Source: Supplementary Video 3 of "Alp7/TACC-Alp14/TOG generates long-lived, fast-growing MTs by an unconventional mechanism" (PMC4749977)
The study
The authors rebuild dynamic microtubules from purified S. pombe tubulin and test how Alp14, a TOG-family microtubule polymerase, and its TACC-family binding partner Alp7 affect their growth and shrinkage.

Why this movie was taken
It compares microtubule dynamics in two in vitro assays, with no cells present. Left panel: 50 nM Alp14. Right panel: 50 nM Alp14 plus Alp7 (the label gives no Alp7 dose; the paper's matching table lists 100 nM). Grey is darkfield, showing unlabelled microtubules; green is an overlay of fluorescence images of Alexa 488-labelled, GMPCPP-stabilised pig brain tubulin seeds, attached to the coverslip by antibodies. Neither Alp14 nor Alp7 is labelled. Assays were at 25 °C. Each panel has its own clock: left 2 to 1341 s, right 0 to 1338 s, about 3.6 s per movie frame on average. Scale bars 10 µm. The tubulin concentration is not stated for this movie.

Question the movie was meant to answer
Does adding Alp7 change how microtubules grow and shrink from seeds in the presence of Alp14, and if so, how?

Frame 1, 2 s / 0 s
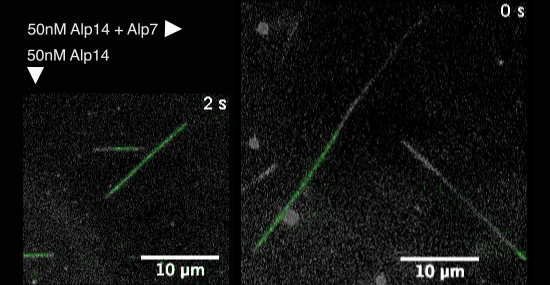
Both chambers hold the minimum needed for dynamic instability: purified fission yeast αβ-tubulin and stabilised pig-tubulin seeds. The seeds' GMPCPP lattice resists disassembly, so each is a permanent template. Unlabelled yeast tubulin adds to its ends as GTP-dimers and hydrolyses GTP after incorporation; an end that loses its GTP-rich cap undergoes catastrophe and shrinks back toward the seed. In TOG polymerases generally, TOG domains bind free tubulin and speed its delivery to the plus end. Alp7 binds Alp14, and the test is whether it alters growth speed, shrinkage speed or the frequency of switching.

Microtubules have already assembled in both chambers, so the clocks do not mark the start of polymerisation. With Alp14 alone, the short seed carries about 2.5 µm of new lattice at one end and under 1 µm at the other, while the long seed has no clear extension. The longer side is probably the plus end, though nothing marks polarity. With Alp7 added, extensions of roughly 18 and 20 µm project from two seeds. The second looks thicker distally, possibly from another microtubule alongside or a change in focus. These lengths hint at faster or longer-lasting growth, but unequal time since mixing could also explain them; one frame gives no rates.

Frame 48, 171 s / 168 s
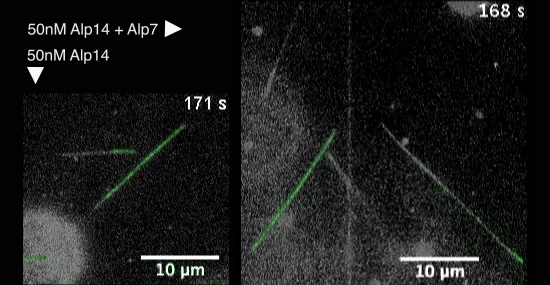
The seeded microtubules now show both phases of dynamic instability: slow, sustained growth in each chamber and, with Alp7, one complete catastrophe. With Alp14 alone, the short seed's longer extension grows from about 2.5 to 6 µm, roughly 1.3 µm/min, the long seed gains about 1.5 µm at its lower end, and a third seed at the field's edge extends to about 3 µm. The short seed's opposite extension, barely growing, disappears between about 163 and 171 s, so it probably shrank back.

With Alp7, the long microtubule lengthens from about 20 to 24 µm, about 1 µm/min. The other keeps most of its 18-20 µm until about 67 s, then shortens progressively from its tip, to about 14 µm at 78 s, 6 µm at 89 s and 2 µm at 96 s, leaving a bare seed by 103 s. Steady loss from the tip at roughly 40 µm/min, with each remaining stretch still in line with the seed, is what cap loss and catastrophe predict and argues against breakage at the seed. The template has not clearly regrown by 168 s.

Growth overlaps in the two chambers, which weakens the earlier hint of faster growth with Alp7.

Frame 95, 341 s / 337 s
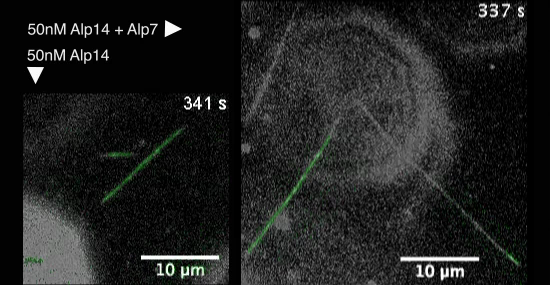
With Alp14 alone, all three seeds lose their yeast-tubulin extensions. The short seed's 6 µm extension shortens over successive images from about 182 s and is gone by 193 s, roughly 35 µm/min and more than twenty times its growth rate. The edge seed's extension, about 3 µm, and the long seed's lower one, nearly 2 µm, follow between about 217 and 229 s. Rapid loss down to an intact GMPCPP template fits GTP-cap loss and catastrophe. Restart is slow: the short seed carries a visible stub only by about 290 s and roughly 1 µm at 341 s, while the long seed's lower end is still bare.

With Alp7, the bare seed regrows from the same end, reaching roughly 1 µm by 225 s and 3 µm by 337 s, so its template survived the catastrophe. The long microtubule grows from about 24 to 28 µm at roughly 1.5 µm/min, without a visible collapse. A third microtubule, rooted outside the field, also keeps extending at about 1.2 µm/min until its tip reaches the field's edge. Longer persistence with Alp7 is possible, but rests on very few microtubules.

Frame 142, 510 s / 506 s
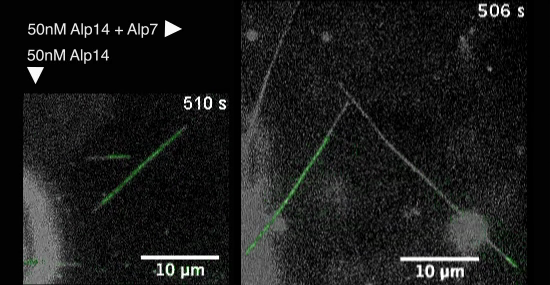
Most seeded ends in both chambers are in their growth phase. With Alp14 alone, the stub on the short seed was real regrowth, reaching nearly 3 µm at about 0.5-0.6 µm/min, while the sub-micrometre stub at its opposite end vanishes between about 402 and 416 s, probably a small catastrophe. The long seed's lower end re-extends from about 400 s, adding roughly 1.5 µm, after some 175 s bare. Its intact GMPCPP template can therefore restart growth, but after a long delay. Its upper end creeps out at only about 0.25 µm/min, so each of these seeds has one faster and one slower end, probably plus and minus. The edge seed lengthens its extension by about 2.5-3 µm from 369 s, at about 1.1-1.3 µm/min.

With Alp7, the regrowing extension goes from about 3 to 5 µm, and the long one from 28 to about 31 µm, both near 1 µm/min. The shorter microtubule's tip reaches the longer one's shaft, without visible collapse of either; actual contact is uncertain. The fading at 449 s is defocus, since the same lattice returns at 477 s.

Growth rates still overlap, so any Alp7 effect may lie mainly elsewhere, perhaps in catastrophe.

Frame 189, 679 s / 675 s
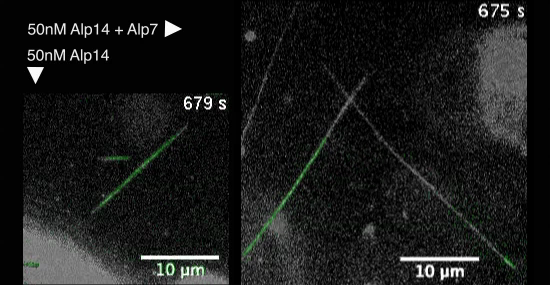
The two chambers now differ most in how long growth lasts. With Alp14 alone, microtubules keep undergoing catastrophe: the long seed's lower stub, about 1.5 µm, is lost between about 524 and 531 s, and the short seed's nearly 3 µm extension by 535 s. The edge seed's extension, more than 5 µm long, then shortens over successive images from about 553 s and is almost gone by 564 s, roughly 30 µm/min. The long seed's upper stub survives throughout, so these losses are not defocus. The short seed stays almost bare until about 620 s, then adds about 1.3 µm, so slow restart again follows fast loss; the long seed's lower end also restarts.

With Alp7, both followed microtubules grow without visible collapse: the shorter extension from about 5 to 9.5 µm (near 1.5 µm/min), the longer from about 31 to 34-35 µm. The shorter one passes straight across the other's shaft, so any contact neither blocked nor destabilised its tip.

Growth with Alp7 is also somewhat faster here, 1.1-1.5 against 0.4-0.8 µm/min, but the larger difference points to fewer catastrophes. That could mean better GTP-cap maintenance, but the sample remains tiny.

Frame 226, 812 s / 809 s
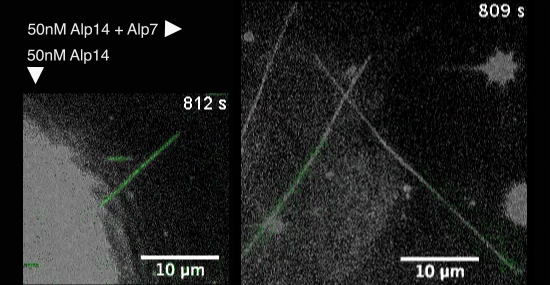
The two chambers keep diverging in how long growth lasts. With Alp14 alone, growth stops early again: the short seed's extension, near 1.5 µm, is lost between 744 and 748 s, and the long seed's stub at its upper end by about 759 s. The same long seed's lower end keeps growing, from about 1.3 to 3 µm by 791 s (roughly 0.9 µm/min). Defocus therefore cannot easily explain the losses, and the two ends of one template switch independently. Their near-coincidence is probably chance. The edge seed has regrown about 2 µm when last visible near 752 s; debris then covers it, so its fate cannot be scored. By 812 s bright debris also hides the long seed's growing end.

With Alp7, both followed microtubules keep growing without visible catastrophe: the shorter from about 9.5 to 12 µm (near 1.3 µm/min), the longer by about 2 µm (0.9 µm/min), to roughly 36 µm. Individual growth rates still overlap with Alp14 alone, so rarer catastrophe, possibly through a more stable GTP cap, remains the clearer contrast.

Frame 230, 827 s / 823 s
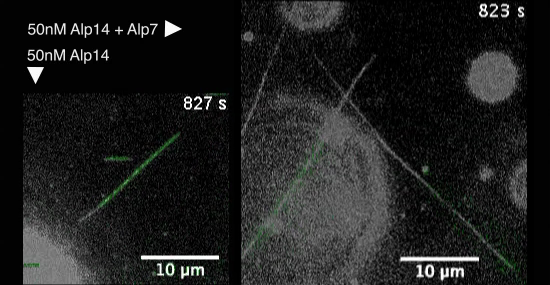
With Alp14 alone, the long seed's lower end is still in its growth phase, which settles the uncertainty left when debris hid it. As the debris clears, the yeast-tubulin extension reappears at about 3.3 µm, against 3 µm at 791 s, or roughly 0.5 µm/min. A full catastrophe in between is very unlikely, because regrowth at about 1 µm/min could not have rebuilt 3 µm within that time. This end has therefore kept a GTP cap well after the opposite end of the same template lost its stub, supporting independent switching. The opposite end remains bare, and the short seed shows at most faint new stubs, again consistent with slow restart from the template.

With Alp7, neither followed microtubule collapses. Any tip advance over 14 s is within measurement error, and debris crossing the shorter one masks its lattice without shortening it. This interval is too short to change the comparison of catastrophe frequency.

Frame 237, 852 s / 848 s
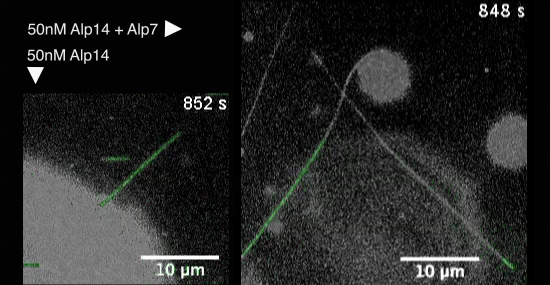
With Alp7, the shorter microtubule's tip has stopped advancing and its shaft begins to bow, so the yeast-tubulin extension is behaving as a flexible elastic rod under load. The tip stays where it was at about 825 s, and the seed stays in place, while the straight lattice between them starts to curve from about 837 s. Its length along the curve has reached about 13 µm, slightly more than the straight distance between its ends. Growth against a tip stuck to the glass or another obstacle would buckle it this way. An out-of-focus particle drifts beside the tip just as the bend appears and covers it at 848 s, so a push or local flow could have contributed. The lattice bends without visible breakage or catastrophe. The long microtubule also persists; its tip may have advanced about 0.5 µm, consistent with its earlier growth rate but close to measurement error.

With Alp14 alone, the long seed's lower extension survives until debris covers it again near 848 s, so its absence at 852 s is not evidence of shrinkage. The opposite end remains bare, and the short seed has at most a faint stub, so slow restart continues. The comparison of catastrophe frequency is unchanged.

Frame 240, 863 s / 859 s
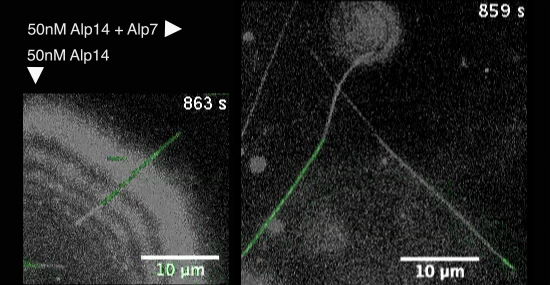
With Alp14 alone, the long seed's lower end is still growing. As the debris moves off, its yeast-tubulin extension reappears at about 4 µm, against 3.3 µm at 827 s, or roughly 1.2 µm/min. This confirms that its disappearance was masking, and that this end has kept a GTP cap while the opposite end stays bare. The edge seed also emerges with over 3 µm of lattice, against about 2 µm when last seen near 752 s. Growth at about 0.6 µm/min accounts for that gain, so this end probably grew throughout without a catastrophe. Debris now crosses the short seed, so its faint stub cannot be scored.

With Alp7, the shorter extension stays bowed, about 13 µm along its curve, with its seed anchored and its tip in the same place as before. The bend persists at 855 s, when no particle is over it, and with the particle gone its true shape is a gentle S rather than the tight hook it suggested. A held tip is therefore a better explanation than a particle dragging the lattice. Neither microtubule undergoes catastrophe, and 11 s is too short for a growth rate.

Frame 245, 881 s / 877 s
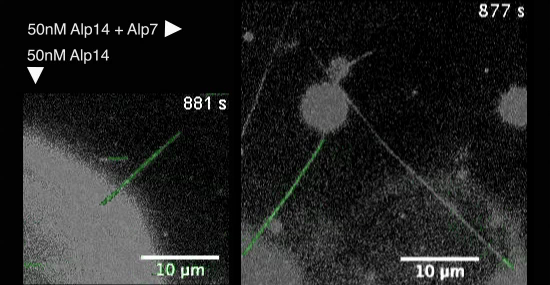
With Alp14 alone, the short seed has restarted growth. It emerges from the debris with a stub of about 1 µm at its left end, the same end that lost its extension around 744-769 s, which makes the earlier faint stubs more credible. Regaining so little in over 100 s fits slow, perhaps repeatedly failing, restart from the GMPCPP template. The long seed's lower extension still measures about 4 µm at 873 s, with no resolvable gain over 10 s; debris then hides it and the edge seed's extension, so neither can be scored at 881 s.

With Alp7, the shorter extension remains bent but intact. Its tip stays in place on the far side of a particle that moves across its middle, so the lattice under the particle is masked rather than lost, and its path still measures roughly 13 µm. The particle may be pressing on or sticking to the lattice. The long microtubule also persists, and with no catastrophe seen in either chamber, the comparison is unchanged.

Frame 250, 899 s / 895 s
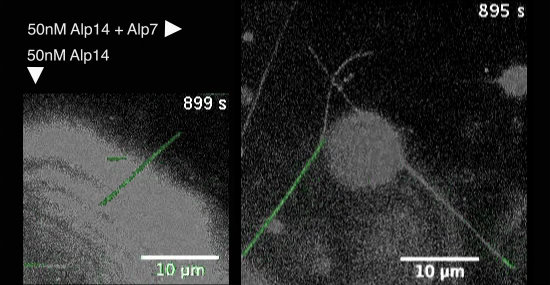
With Alp7, the shorter microtubule has kept its yeast-tubulin extension through the particle's passage. The particle moves off by 888 s, exposing continuous lattice from seed to tip, roughly 13-14 µm along the curve, which confirms the earlier masking reading and shows no breakage or catastrophe. The S-shape and tip position persist to 895 s with nothing visible on the bend. A free microtubule this long should straighten within about a second or so, so something is probably still holding it: tip adhesion to the glass, contact where it crosses the long microtubule, or steady flow. Adhesion or contact now seems likelier than a particle pulling. The long microtubule reaches about 36-37 µm, with too little gain to measure, before the particle covers its middle.

With Alp14 alone, the edge seed reappears with about 3 µm of lattice, no measurable change since 863 s. Debris covers the short seed's stub from 888 s and the long seed's lower end throughout, so neither shows growth or catastrophe.

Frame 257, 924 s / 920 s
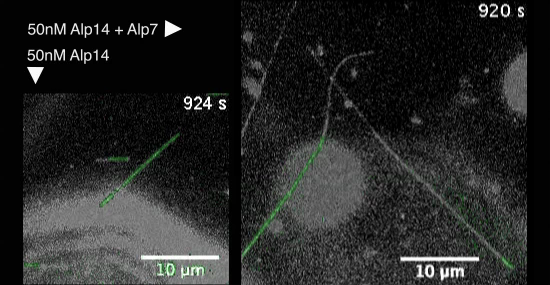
With Alp14 alone, the short seed's restarted end stays in its growth phase. When debris clears, its yeast-tubulin stub measures a little over 1 µm at 902 s and about 1.5 µm at 924 s. Against about 1 µm at 881 s, that is roughly 0.7 µm/min, though the gain is close to measurement error. Once a stub takes hold on the GMPCPP template, it therefore elongates at near its earlier rate, so the long wait lay mainly in restarting. The long seed's upper end remains bare; debris hides its lower end and the edge seed.

With Alp7, the shorter microtubule keeps its S-shape and fixed tip while particles come and go, but its length along the curve creeps up to about 14.5 µm. Its crossing with the long microtubule slides as the bend deepens, so the restraint is more likely at the tip than at the crossing, and the tip probably goes on adding tubulin while held. The long microtubule is intact to 917 s, but its distal few micrometres are too faint at 920 s, with debris nearby, to score as catastrophe.

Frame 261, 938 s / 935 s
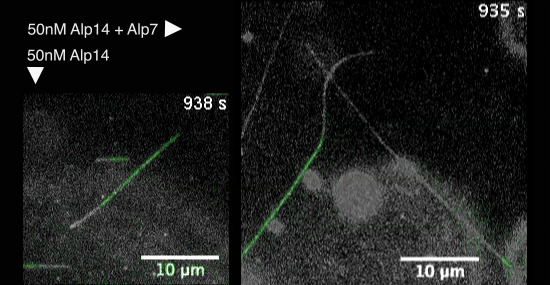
With Alp14 alone, both longer extensions prove to have kept growing while debris hid them. The long seed's lower end, exposed at 931 s and again at 938 s, carries nearly 5 µm of yeast-tubulin lattice, against about 4 µm at 873 s, or roughly 0.7 µm/min. The edge seed's extension is now about 4 µm, up from 3 µm around 899 s. These ends have held their GTP caps for minutes, so Alp14 alone permits sustained growth as well as early catastrophe. The long seed's upper end remains bare, and the short seed's stub stays near 1.5 µm, with no resolvable gain in 14 s.

With Alp7, the long microtubule's distal lattice is visible again by 924 s, reaching about 37 µm. Growth could not rebuild several micrometres in 4 s, so its faintness at 920 s was loss of contrast, probably defocus, rather than catastrophe. The shorter microtubule stays bent and intact, its tip essentially stationary, consistent with continued restraint.

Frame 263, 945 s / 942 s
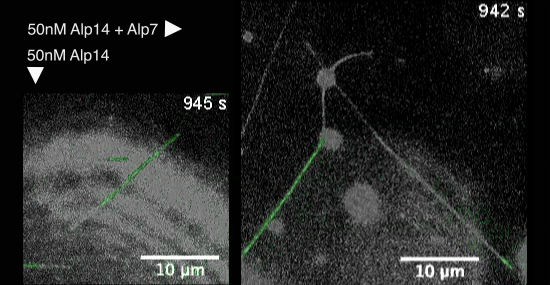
Neither followed microtubule with Alp7 switches to shrinkage here. At the shrinkage speeds implied earlier (11-20 µm/min), a catastrophe early in these 7 s would have removed more than 1 µm of yeast-tubulin lattice, yet both tips hold their positions. Growth near 1 µm/min would add only about 0.1 µm, too little to resolve. The shorter microtubule stays bent, its tip fixed, while one particle lies over the crossing and another beside the junction between seed and extension. Lattice is visible between and beyond them, so the particles mask it without severing it. The bend predates their arrival, so they probably do not cause it.

With Alp14 alone, the short seed's stub (about 1.5 µm) and the long seed's lower extension (nearly 5 µm) are intact at 942 s. Dense out-of-focus debris then hides the stub and leaves only a faint trace of the extension, so their fading by 945 s is not evidence of catastrophe. The comparison is unchanged.

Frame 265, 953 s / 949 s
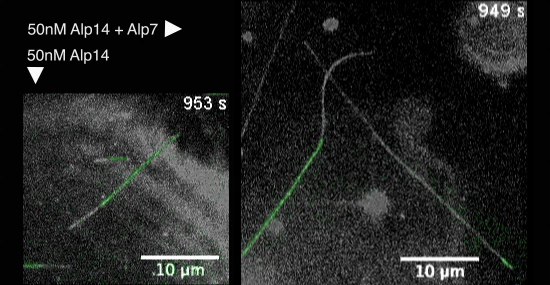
With Alp14 alone, the followed ends have kept their yeast-tubulin lattice. Once the debris clears at 953 s, the short seed carries a stub of about 1.6 µm, the long seed's lower extension is nearly 5 µm and the edge seed's is about 4 µm. At about 1 µm/min, the stub and long extension could not have been rebuilt in this interval, so their fading at 945 s was masking rather than catastrophe. The long seed's upper end remains bare.

With Alp7, the shorter microtubule stays bent after both particles leave, its lattice continuous from seed through the crossing to a nearly stationary tip. This further weakens the idea that particles maintain the bend, and supports adhesion or contact. The turn begins where the straight, antibody-held seed meets the flexible extension, probably because only the seed is fixed along its length. The long microtubule is intact at roughly 37-38 µm. Neither chamber shows a catastrophe, and any growth is too small to resolve.

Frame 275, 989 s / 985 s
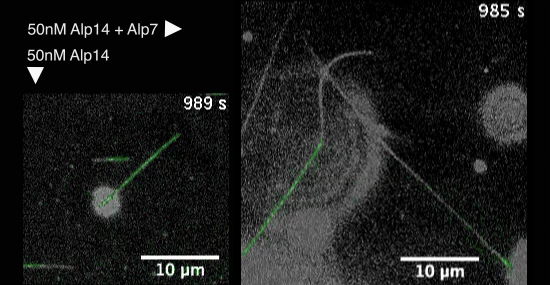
With Alp14 alone, the long seed's lower end abruptly loses its lattice, ending several minutes of sustained elongation. Its nearly 5 µm yeast-tubulin extension persists to 978 s, is slightly shorter at 981 s, about 4 µm, and the template is bare at 985 s with no particle over it. Some 4 µm therefore vanished between two images under 4 s apart, at least 60 µm/min, about twice as fast as the losses that could be followed step by step. GTP-cap loss and very fast shrinkage could do this, but an out-of-focus particle was beside the extension at 981 s, so it may instead have snapped off near the template. The other ends keep growing independently: the short seed's stub reaches about 2 µm and the edge seed's extension gains a few tenths of a micrometre.

With Alp7, both microtubules persist despite large out-of-focus debris. The shorter keeps its tip in place while its bent lattice lengthens from about 15 to 15.5 µm, as expected if the held tip keeps adding tubulin, and the long one may have gained about 0.5 µm. The contrast in how long growth lasts therefore increases.

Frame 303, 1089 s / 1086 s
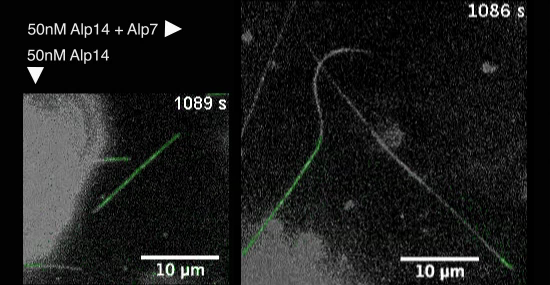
With Alp14 alone, the long seed's lower end returns to growth. Its template is bare at 1007 s with no particle over it, confirming the earlier loss. A stub is evident by 1039 s and reaches about 1 µm by 1089 s. Restart therefore took about 50 s or less, faster than the earlier waits of over 100 s, as expected if initiation from GMPCPP lattice is random. The short seed's stub grows from about 2 to 2.8 µm by 1071 s before debris covers it, and the edge seed's extension gains about 1 µm, both near 0.6-0.7 µm/min.

With Alp7, the shorter microtubule's tip stays put while its arc becomes rounder, its length along the curve rising from about 15.5 to 17 µm, near 0.8-0.9 µm/min. The straight distance from seed to tip stays at about 12.7 µm, so the seed is not feeding in slack. Continued tubulin addition at the held tip, at little less than its free rate, best explains the growing buckle. The long microtubule reaches about 40 µm; its distal lattice fades at 1053 s, reappears by 1068 s and is faint again at 1086 s, so I would not score catastrophe.

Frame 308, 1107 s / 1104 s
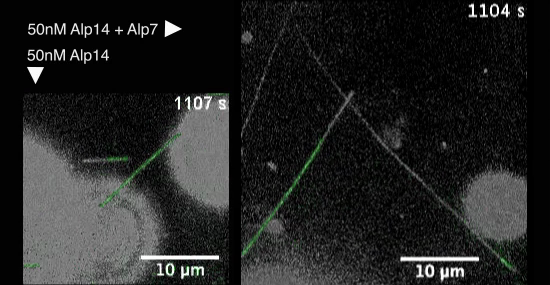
With Alp7, the shorter microtubule switches from growth to catastrophe and shrinks in full view for the second time. Between 1089 and 1093 s its restrained tip comes free and the bent extension springs straight, confirming that the lattice was held under elastic strain. The bent extension measured about 17 µm, yet the first straight image has only about 14.5 µm, so some 2.5 µm had already gone when the tip was first seen free. Loss then continues steadily from the tip to about 7 µm at 1104 s, roughly 40 µm/min, matching its first catastrophe. Catastrophe may therefore have eroded the anchored tip and so freed it, although buckling or release could have triggered it or broken off the tip; the frames cannot order them. Alp7 thus permits very fast shrinkage, no slower than the 30-35 µm/min followed with Alp14 alone. The long microtubule persists near 40 µm, its distal lattice again visible, so its earlier fading was optical.

With Alp14 alone, the short seed's stub reaches about 3.2 µm. The long seed's stub lasts until at least 1100 s, then debris hides it, and by 1107 s debris covers the edge seed's extension too.

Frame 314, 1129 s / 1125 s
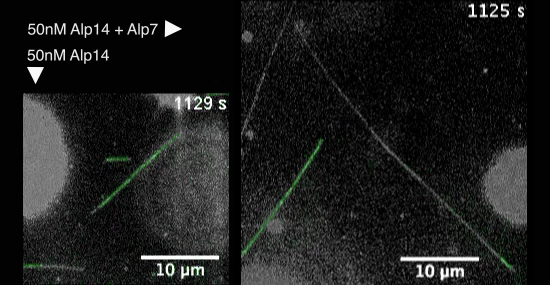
Microtubules in both chambers now disassemble back to their templates, allowing a direct comparison of shrinkage. With Alp7, the shorter microtubule continues its catastrophe without rescue: its yeast-tubulin extension falls from about 7 µm at 1104 s to 1.5 µm at 1115 s, and the seed is bare by about 1122 s. That is roughly 30 µm/min, somewhat below the earlier 40, and shrinkage stops at the GMPCPP lattice.

With Alp14 alone, the short seed's extension is still about 3 µm at 1118 s, only about 0.5 µm at 1122 s and gone by 1125 s, with no debris over it. This implies at least about 35 µm/min, similar to its loss near 190 s and the edge seed's near 560 s, so nothing here suggests that Alp7 slows shrinkage. The main contrast remains how rarely catastrophe occurs with Alp7, where the long microtubule still persists near 40 µm. Meanwhile the long seed's lower stub emerges at about 1.5 µm and the edge seed's extension at about 5.5 µm, so ends still switch independently. Neither newly bare seed has restarted.

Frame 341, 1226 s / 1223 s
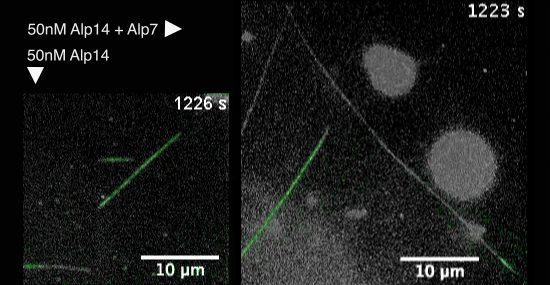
Templates stripped by catastrophe now restart growth in both chambers. With Alp7, the shorter microtubule's seed carries a visible yeast-tubulin stub by about 1176 s, at the end that lost its extension, and about 1.5 µm by 1223 s. With Alp14 alone, the short seed restarts later, showing a left stub near 1200 s and about 1 µm by 1226 s. The restarts followed roughly 50 and 75 s of near-bare template, so this pair gives no strong sign that Alp7 speeds initiation.

With Alp14 alone, the long seed's lower extension grows to nearly 2 µm by 1176-1205 s, is visibly shorter at 1212 s and gone by about 1216 s, with no debris covering it. This is another early catastrophe, while the edge seed's extension grows steadily to about 6.5 µm.

With Alp7, the long microtubule persists through its twentieth minute of observation, extending by perhaps 2 µm to about 42-43 µm, although its distal lattice is faint. Rare catastrophe rather than faster growth remains the clearest contrast, still from very few ends.

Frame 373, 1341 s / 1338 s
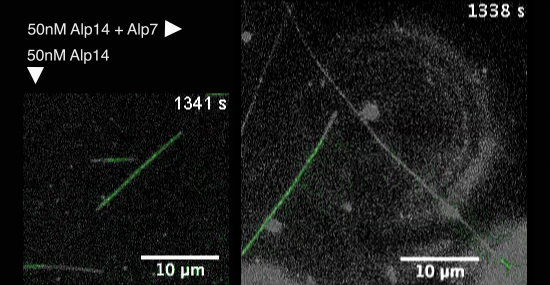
Growth dominates the final two minutes in both chambers. With Alp14 alone, the edge seed's extension lengthens from about 6.5 to 8 µm (0.8 µm/min), showing that Alp14 alone can sustain long growth, and the short seed's left stub goes from about 1 to 2 µm. The long seed's lower end carries only about 0.5 µm; a slight gain and loss around 1284-1302 s is too small to score.

With Alp7, the restarted extension grows from about 1.5 to nearly 4 µm, near 1.3 µm/min, somewhat faster here but within the range seen with Alp14 alone. The long microtubule's lattice stays traceable to the field's edge, as does the third microtubule that enters from outside the field, so neither shows catastrophe, but further tip growth cannot be measured.

Over the whole movie, about thirteen losses occurred across the ends of three seeds with Alp14 alone, two of them of stubs about 1 µm or shorter, against two with Alp7. Growth with Alp7 was also usually the faster. Alp7 probably helps Alp14 keep growing ends stable, but unlabelled proteins and few microtubules leave the mechanism open.

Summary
Purified fission yeast tubulin grows from stabilised seeds and, after probable loss of its GTP cap, shrinks back to them. With Alp14 alone, ends cycled repeatedly: about thirteen losses, including the short seed's longer side by 193, 535, 748 and 1125 s, the long seed's lower end by 229, 531, 985 and 1216 s, and the edge seed's by 225 and 567 s. The faster ends grew at 0.4-1.4 µm/min, mostly 0.5-0.7. Losses that could be followed ran at 30-35 µm/min; the one at 981-985 s was about twice as fast and may have been breakage. One edge-seed extension still reached 8 µm by 1341 s.

With Alp7 added, one extension grew from about 20 µm to at least 42 µm without visible collapse, and a third microtubule, rooted outside the field, also persisted to the end. The other shrank from 18-20 µm to its seed between about 67 and 103 s, at roughly 40 µm/min, and regrew. Its tip stuck at about 825 s while its lattice lengthened and buckled; it sprang free at 1089-1093 s, shrank at 30-40 µm/min to its seed by 1122 s, then regrew to nearly 4 µm. Seeds survived every loss and no rescue was seen before the template. Passing debris often hid ends without changing them.

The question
Partly. Adding Alp7 went with longer-lasting growth: two losses in roughly 40 end-minutes of growth from the two followed seeds, against about ten in roughly 55 at the faster ends with Alp14 alone. Compare 2/0 s with 1341/1338 s. Growth with Alp7 was about 0.9-1.5 µm/min, averaging near 1.1; most phases with Alp14 alone were slower, so Alp7 probably also speeds growth, perhaps 1.5-2-fold, though the ranges overlap and my earlier emphasis on similar growth was too strong. Shrinkage was similarly fast in both. Few microtubules, unmarked polarity, unstated tubulin and no tubulin-only or Alp7-only panel prevent a firm or mechanistic answer.

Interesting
1. From about 828 to 1087 s, the Alp7 microtubule's tip stayed in place, 12.7 µm from its seed, while its length along the curve rose from about 12.8 to 17 µm, near 1 µm/min. A held tip apparently kept adding tubulin almost as fast as a free one and buckled its own lattice. About 2.5 µm had gone when the tip was first seen free, so catastrophe may have caused the release rather than followed it. In mammalian systems, a CLASP TOG-like domain suppresses catastrophes, including those at physical barriers (PMC6035287); whether Alp14 with Alp7 does so is a guess. Test: grow tips against barriers or in an optical trap, with labelled Alp14 and Alp7.

2. With Alp14 alone, the long seed's lower end kept growing for over 200 s after its upper end lost its stub (by 759 s). The upper end, and the short seed's right end, grew at only about 0.2-0.3 µm/min, so these are probably minus ends. Independent switching is fairly certain; polarity is not. Test: polarity-marked seeds, scoring each end with and without Alp7.

3. Bare templates waited from about 50 s or less (after 985 s) to about 175 s (225-400 s) before clear regrowth. Starting from a blunt seed may be a separate, chance-driven step; moderately sure, since short stubs are hard to see. Test: measure lag distributions across tubulin, Alp14 and Alp7 doses.

